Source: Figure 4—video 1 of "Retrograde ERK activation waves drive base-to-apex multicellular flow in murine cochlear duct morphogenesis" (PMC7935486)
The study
The authors film developing mouse cochlear ducts kept alive in culture, using a FRET biosensor for the kinase ERK, and ask how cell behaviour and ERK activity relate to the duct's elongation and bending.

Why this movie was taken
It tests the role of actomyosin contraction. A cochlea dissected at embryonic day 12.5 from a mouse expressing the sensor ubiquitously was cultured and imaged by two-photon microscopy at the floor plane of the duct. Blebbistatin (30 µM), used to suppress actomyosin contraction, was added immediately before time zero; frames before that are the untreated period of the same sample. The sensor is in the cytosol. Colour (blue, white, magenta) gives the FRET/CFP ratio, a readout of ERK activity; brightness gives FRET-channel intensity. No colour key is printed; magenta is presumably the high end. Single panel, 12 min interval, printed clock from −564 to 300 min, scale bar 50 µm. A "Blebbistatin" label is printed in the last frame.

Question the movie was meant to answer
Do the ERK signal, the duct's shape or the cells' movement differ before and after blebbistatin, and if so when and where?

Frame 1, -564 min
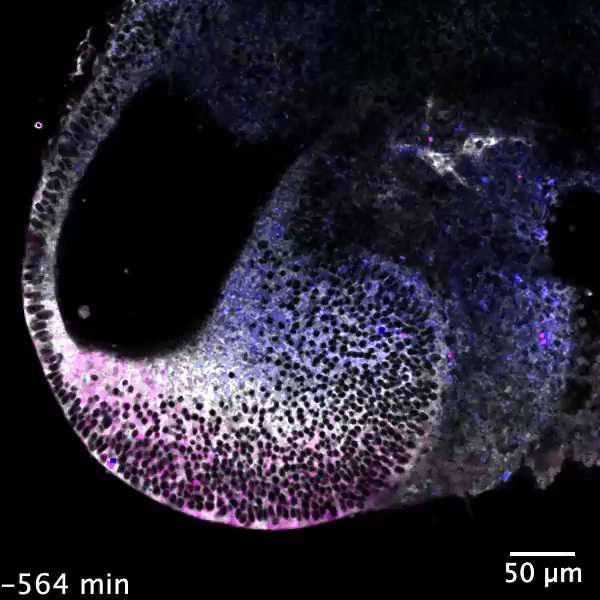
The cochlear duct at E12.5 is an epithelial tube that lengthens and coils within mesenchyme. Its wall is a pseudostratified epithelium: each cell spans the wall, with nuclei packed at different depths. Growth, cell rearrangement and movement, and actomyosin tension could all shape the tube. In other epithelia, ERK activity and contraction regulate each other, since stretch can activate ERK and ERK can alter contractility. Blebbistatin inhibits non-muscle myosin II, so it will test whether ERK patterning, tissue movement and bending need contraction.

Here the duct is untreated, more than nine hours before the drug, and already strongly curved, with a smooth epithelial wall around an open lumen. Nuclei appear as dark holes because the sensor is cytosolic. They are elongated across the wall where it is cut side-on and small and round where the floor is cut more face-on, while the strip bordering the lumen is nearly nucleus-free, as expected for apical cytoplasm. ERK activity is regional: assuming the presumed scale, it is high along the outer, convex side of the bend, intermediate across the floor and low on the inner side and in most of the mesenchyme. The rounded, nucleus-dense end is probably the growing apex. One frame cannot show whether this ERK domain is stable or travelling, or whether cells are moving.

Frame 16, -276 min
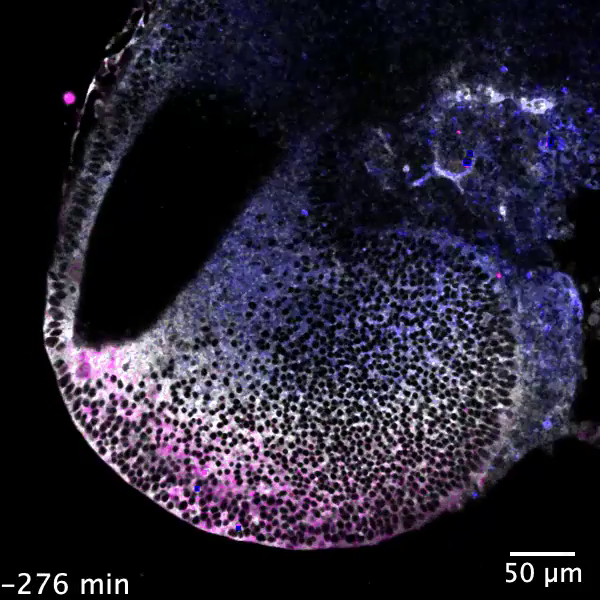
The untreated duct keeps growing at its rounded, probably apical end, which now lies about 40 µm farther from the opposite wall; roughly two thirds of this accrued in the unfilmed stretch before −360 min. The mesenchyme beyond it has thinned to a narrow rim, perhaps pushed aside or compressed. Once filming resumes, nuclei can be seen streaming coherently from the basal flank around the convex side toward the apex at about 20 µm/h, while the centre of the floor and the thin wall move far less. Cell inflow therefore probably feeds the growing end, with proliferation adding an unknown share. The lumen has also narrowed as the floor spread across it, mostly before −360 min. Floor nuclei near the outer edge now look rounder, so some of that change may reflect a tilted or shifted optical plane.

The ERK pattern is a lasting regional domain: high along the convex side, low on the inner side. Within it activity is dynamic, and between about −336 and −276 min a high-ERK patch extends away from the rounded end toward the base. That suggests a base-directed wave, though patchy local activation remains possible. In migrating epithelial sheets, cells often move against ERK waves, which fits the apexward flow here. This is the pre-drug baseline.

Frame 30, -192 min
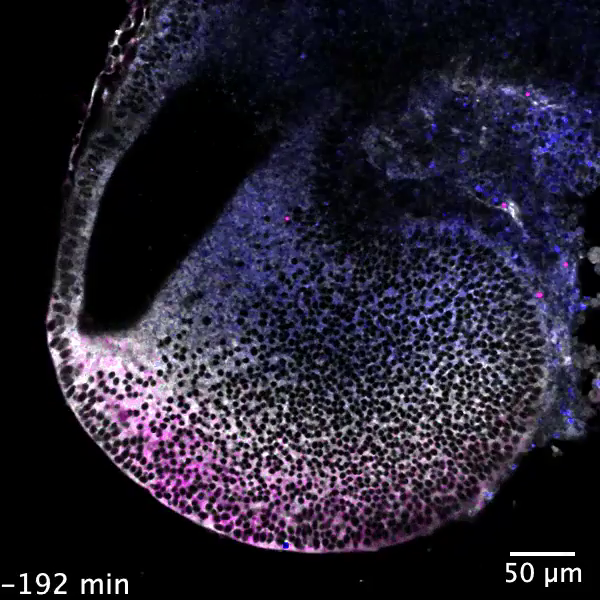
The duct is still advancing at its rounded, presumably apical end: that margin moves about 18 µm farther from the opposite wall in 84 minutes, a little more than in the previous 84, while that wall barely shifts. The epithelium is therefore extending rather than drifting as a whole. Its cells keep streaming around the convex side toward the apex at about 20 µm/h, so the inflow that probably feeds the growing end is steady. The mesenchyme ahead narrows to roughly half its width and loose round cells lie beyond it, so it is probably being compressed, displaced or shed. The lumen shrinks only slightly.

ERK activity keeps its high-outside, low-inside pattern, but the strongest zone within the outer domain shifts toward the base by several tens of micrometres. The mid-convex side gradually loses activity while the flank nearer the lumen corner gains it, mainly after −252 min; cells right at the corner lose some. Because the cells move the opposite way, they cannot be carrying the signal, which strengthens the idea of a base-directed wave, although local activation in sequence would look alike.

A few rounded, filled profiles without a nuclear hole could be mitotic cells, in which the sensor enters the former nuclear space. CDK1 can affect such ERK sensors, so their ratios deserve caution.

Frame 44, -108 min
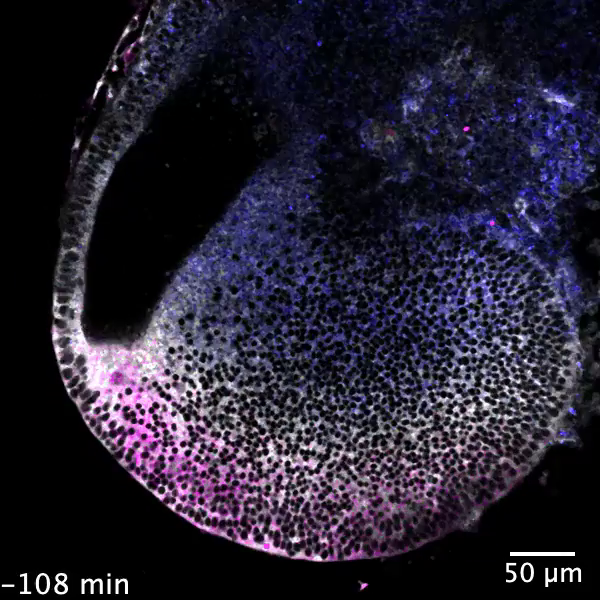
The untreated duct is still elongating: its presumed apical end moves about 25 µm while the opposite wall follows by only about 5 µm, a net extension of roughly 20 µm in 84 minutes. Mesenchyme ahead of this end is now a very thin rim. Cells along the convex side and basal flank keep flowing toward the apex at about 20 µm/h, covering nearly 30 µm in this interval.

The high-ERK zone shifts toward the base. Its strongest patch on the convex flank moves a few tens of micrometres toward the basal lumen corner, where activity partly recovers, while the mid-convex part of the domain fades. The signal thus travels against the cell flow, at a similar pace, so cells are not simply carrying it. This supports the base-directed wave suggested earlier, although successive local activation remains possible. It is also what the sheet-migration idea predicts: in migrating epithelia, cells often advance against an ERK wave. The movie cannot show which drives the other.

Large, rounded, sensor-filled cells continue to appear near the lumen corner, probably mitoses, which in pseudostratified epithelia occur apically. Their high ratio may reflect CDK1 rather than ERK. Proliferation probably contributes to growth.

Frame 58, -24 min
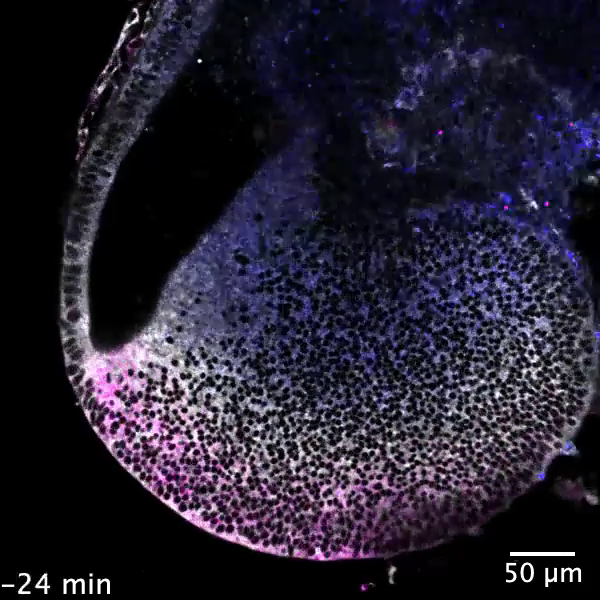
The untreated duct is still being fed by cells moving apically. Nuclei along the convex side and basal flank stream toward the apex at about 20 µm/h, the same speed as in every earlier filmed interval, with no slowing before the drug. The presumed apical end advances at least 15 µm while the opposite wall follows by about 5 µm. This is less net extension than in the previous 84 minutes, but the end now reaches the limit of view, so lengthening can no longer be measured well. Cell flow is therefore the firmer pre-drug baseline. The lumen's basal corner narrows and rounds as epithelium encroaches on it.

The high-ERK zone continues toward the base, against the cell flow. The convex flank stays strong until about -84 min, then fades as the peak settles beside the lumen corner, a few tens of micrometres farther basally. This supports the base-directed wave, although local activation in sequence still fits. Closer to the apex, the convex margin recovers a little, perhaps the start of another rise; in another untreated duct filmed in this study, high-ERK bands arise repeatedly and pass toward the base. Rounded, sensor-filled cells, probably mitotic, still appear transiently by the corner.

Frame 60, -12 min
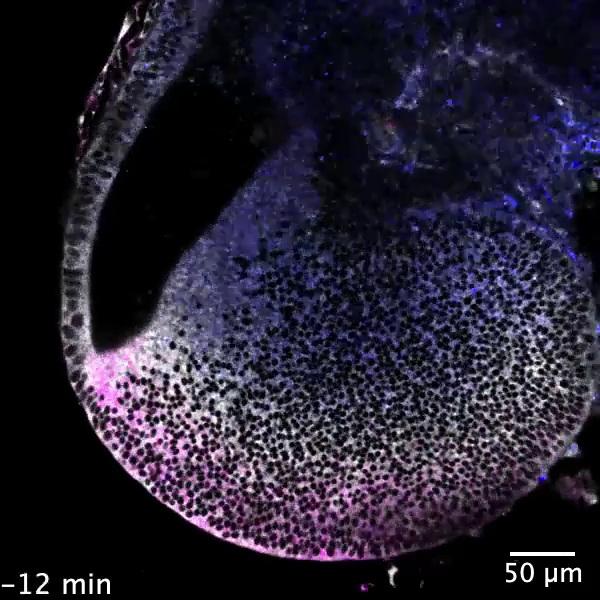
The untreated duct's outline barely changes in these 12 minutes, but its cells are still moving: nuclei on the convex side shift about 4 µm toward the apex, the usual pace of roughly 20 µm/h. The outer contour, presumed apical end and lumen corner stay within a few micrometres of their earlier positions, as expected for so short an interval. This is the last baseline before blebbistatin.

ERK activity remains highest in the epithelium beside the basal lumen corner, with a weaker band along the convex side and low activity toward the inner side. The flank between the corner and the mid-convex wall looks slightly paler, which would fit the high-ERK zone's trailing side fading as the peak holds at the corner. The difference is small, however, and a slight focal shift could contribute, since individual nuclei and mesenchymal spots also differ.

The drug therefore meets a duct whose ERK pattern is regional and changing, and whose epithelium is flowing steadily toward the apex. A clear departure from that flow would point to lost contractility.

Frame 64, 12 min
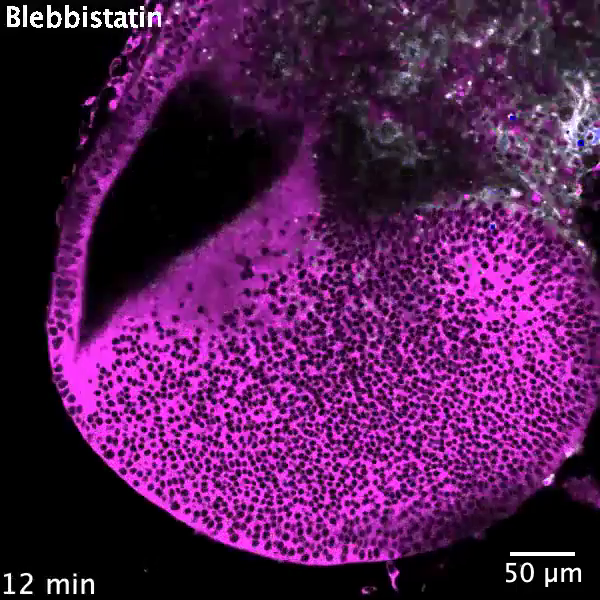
Within minutes of blebbistatin addition the ERK readout rises through most of the duct. At 0 min it nears the display's presumed maximum in the convex domain, lumen corner and apical flank, and is also raised in the thin wall, while the inner floor lags at an intermediate level. By 12 min the inner floor follows and the mesenchyme rises partly. The old high-outside, low-inside order therefore shows in the response; pre-existing ERK differences or drug entry from outside could explain that. Saturated display may now hide any wave.

Lost myosin tension might activate ERK. Handling alone is less likely, since adding cyclopamine to a comparable duct in this study caused no such jump. Sensor-channel intensity rises too, up to twofold, and blebbistatin is itself fluorescent and poorly soluble at this dose (PMC4886532), so drug signal could raise the ratio without ERK, though lumen and medium stay dark.

Cells on the convex side still stream toward the apex at about 18–22 µm/h, so movement does not stop when the readout jumps, while the tissue begins to spread outward. The outline changes little at 0 min. By 12 min, the thin wall has moved about 10 µm outward and the lumen corner has sharpened into a wedge. This could be tissue relaxation, but the lumen's far end now closes within view and a nucleus-poor patch shows near the apical end, so a shifted plane probably contributes.

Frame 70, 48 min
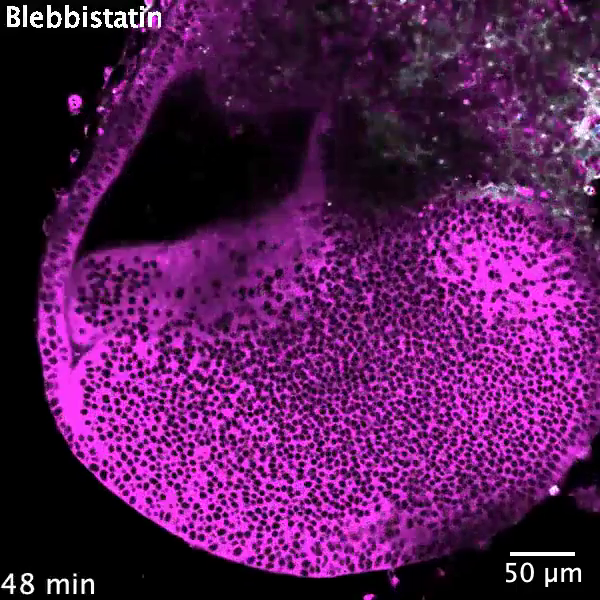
The duct's apexward cell flow collapses as its floor swells into the basal lumen corner and its outer wall eases outward. On the convex side nuclei had streamed at about 20 µm/h; from 12 to 24 min they advance at under 5 µm/h, and by 48 min the flow is near zero. What remains is outward spreading, slowing from about 15 to 8 µm/h. Myosin-driven contraction is therefore probably needed for the flow, although drug toxicity or the loss of ERK pattern could also halt it.

By 24 min the sharp wedge has become a rounded shoulder; by 36 min this tissue meets the thin wall, and by 48 min it holds many nuclei. The lumen edge there has retreated about 75 µm, far faster than before the drug. A thin cleft still separates floor and wall, so their apical surfaces abut without visibly fusing. Myosin normally tenses apical surfaces, so its loss probably lets the floor relax and dome upward through this plane. The thin wall and convex margin also move out 8–9 µm. Such rapid filling cannot be growth, but a shifting focal plane could exaggerate it.

The ERK readout stays near the display maximum across the epithelium, and the mesenchyme keeps rising. Dimmer parts of the inner floor mainly show weaker sensor intensity, not a lower ratio. The response is therefore sustained, with no visible travelling band, though saturation could hide one.

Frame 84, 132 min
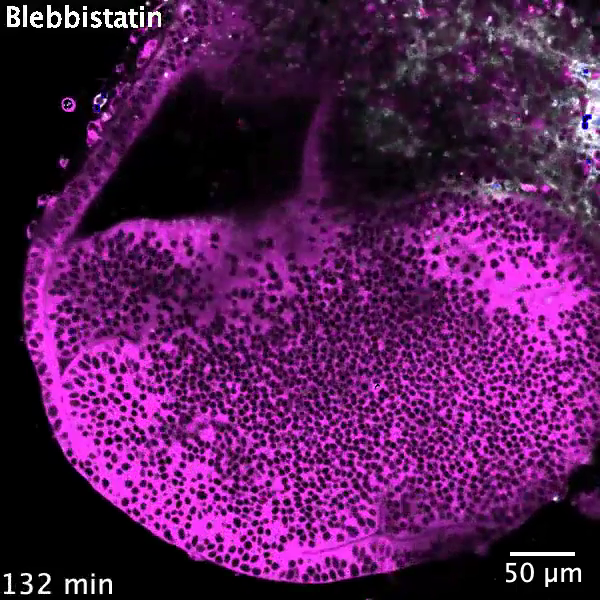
The duct's epithelium keeps relaxing and probably buckling, but more slowly: the floor's swollen edge rises another 20–25 µm into the lumen over 84 minutes. Nuclei steadily fill the formerly pale bulge, as expected if the dome carries nuclear layers up through this plane, though focal drift would look similar. The cleft now proves to run between two folds of floor as well as along the wall. It narrows to a curved seam, with nuclei elongated perpendicular to it around the lower fold. A second seam appears near the convex margin from about 84 min, so folding is not confined to the lumen corner.

The thin wall moves about 10 µm outward and the convex margin about 5 µm, which fits broad tension loss better than growth at one end.

The ERK readout stays near maximum through the epithelium, again hiding any wave. Parts of the mesenchyme instead look paler, so their rise may be partly reversing. Myosin loss, drug fluorescence and culture stress all remain possible causes.

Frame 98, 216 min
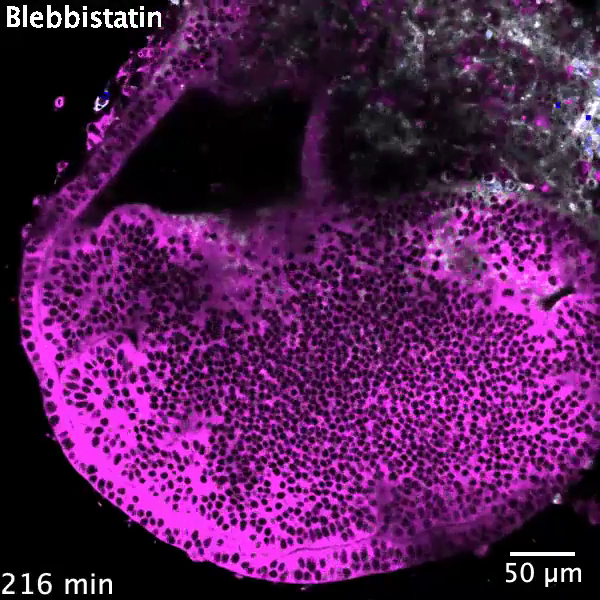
The duct's relaxation is slowing overall, but the floor keeps folding. The swollen floor near the thin wall sharpens into a rounded crest about 10 µm higher, while the thin wall moves outward only 2-3 µm and the convex margin hardly at all. In the fold below the seam, nuclei become longer and fan out more radially, as expected if epithelial cells align across an increasingly curved sheet. Nuclei along the convex side still show no net flow toward the apex, so the epithelium is changing shape without its pre-drug streaming.

From about 144 min a slit opens in the nucleus-poor patch near the presumed apical end, widening and lengthening to about 25-30 µm, and from about 156 min the seam's inner end opens into a small dark gap. These are probably lumen pockets between apical surfaces, supporting the view that the folds abut rather than fuse. A tear or changing focal plane remains possible.

The ERK readout stays near maximum across most epithelium, but paler, grainy patches appear along the lumen-facing floor and beside the apical slit. They could mark local ERK decline or, given their mesenchyme-like texture, other tissue entering the plane. No travelling band is visible.

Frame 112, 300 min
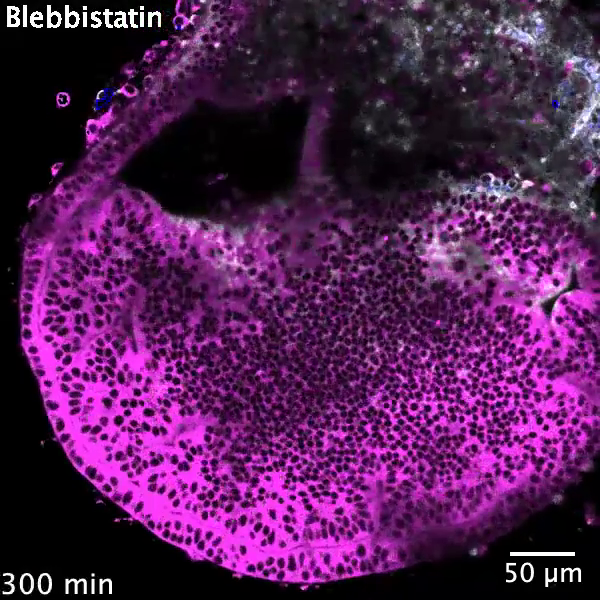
The blebbistatin-treated duct shows no renewed lengthening and no recovery of cell flow: nuclei along the convex side stay within about 1 µm/h of standing still, against about 20 µm/h toward the apex before the drug. Its convex outline hardly moves, while the floor's crest rises about another 10 µm and comes to abut the thin wall, whose inner face now sits further into the lumen. This is continued folding rather than elongation, though the blurrier wall suggests the plane is shifting too.

The seam between the two floor folds fades from about 240 min. Nuclei now lie across its former line, the fan below it loses order, and its inner gap becomes a pale, upright slit. Probably the fold has tilted or flattened so the plane passes beneath its apical surfaces; fusion is not shown. The apical slit instead opens into a branched gap about 40 µm long, as expected where several curved apical surfaces meet, which makes a lumen pocket likelier than a tear.

The ERK readout stays high for five hours without a visible band, although it eases in pale patches along the lumen-facing floor and near the apical gap. Lost contractility plausibly halts the flow and lets the duct relax. Its link to ERK is less certain, because saturation and drug fluorescence limit the readout, and long drug exposure could itself harm cells.

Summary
The cochlear duct is a pseudostratified epithelial tube within mesenchyme. Its shape reflects growth, cell movement and actomyosin tension. Untreated, between −564 and −24 min, it extends by roughly 85 µm net at its rounded, presumably apical end, with no frames between −564 and −360 min. From −360 min to the drug, cells stream along the convex side toward the apex at a steady 20 µm/h or so. The ERK readout stays high on the convex side and low on the inner side. Within this domain, the strongest activity shifts toward the basal lumen corner, mainly after −252 min, against the cell flow, which supports a base-directed wave.

After blebbistatin, the readout rises across the epithelium within 12 min and remains mostly near the display maximum until 300 min. Apexward flow collapses between 12 and 24 min and does not return. The wall and convex margin ease outward. By 48 min the floor fills the basal lumen corner, and it then folds more slowly against itself and the wall. Loss of apical tension probably causes this doming, although a shifting focal plane contributes an unknown share.

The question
The movie shows differences in all three. Cell movement: the epithelium flows toward the apex at about 20 µm/h on the convex side up to 12 min, falls below 6 µm/h from 12 to 48 min, and stays near zero from then to 300 min (−24, 48, 300 min). Outward spreading replaces it briefly. There was no slowing of flow before the drug, so the stop is probably an effect of blebbistatin. Elongation itself is harder to judge, because the presumed apical end reaches the edge of view.

Duct shape: the floor fills the basal lumen corner from 24 to 48 min, then folds through 132 and 300 min, unlike the gradual change before −12 min.

ERK readout: a regional, shifting pattern (−108, −12 min) becomes nearly uniform and high from 0–12 min. Saturation hides any remaining wave, and drug fluorescence could raise the ratio. Handling stress is less likely, since adding cyclopamine to a comparable duct in the same study caused no jump, but no vehicle control is shown here.

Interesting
1. The folded epithelium keeps seams at 132 min, and a branched gap opens near the presumed apical end by 300 min. Apical surfaces may abut without fusing, leaving lumen pockets (moderate confidence; tearing is possible). Z-stacks with ZO-1 and laminin staining would distinguish these.

2. The ERK readout jumps at 0 min, yet apexward flow continues until about 12 min and then stops. Flow may need contraction directly, or it may need the ERK gradient that the jump erases (low to moderate confidence). Blebbistatin with a MEK inhibitor, and MEK inhibition alone, with nuclear tracking and finer time steps, would separate these.

3. The epithelium stays high, whereas parts of the mesenchyme become pale after an initial rise. Epithelial cells may sustain ERK activation when tension falls, or take up more fluorescent drug (low to moderate confidence). Phospho-ERK staining, an ERK-insensitive sensor, non-fluorescent para-aminoblebbistatin (PMC4886532) and inactive-enantiomer or vehicle controls would separate these.

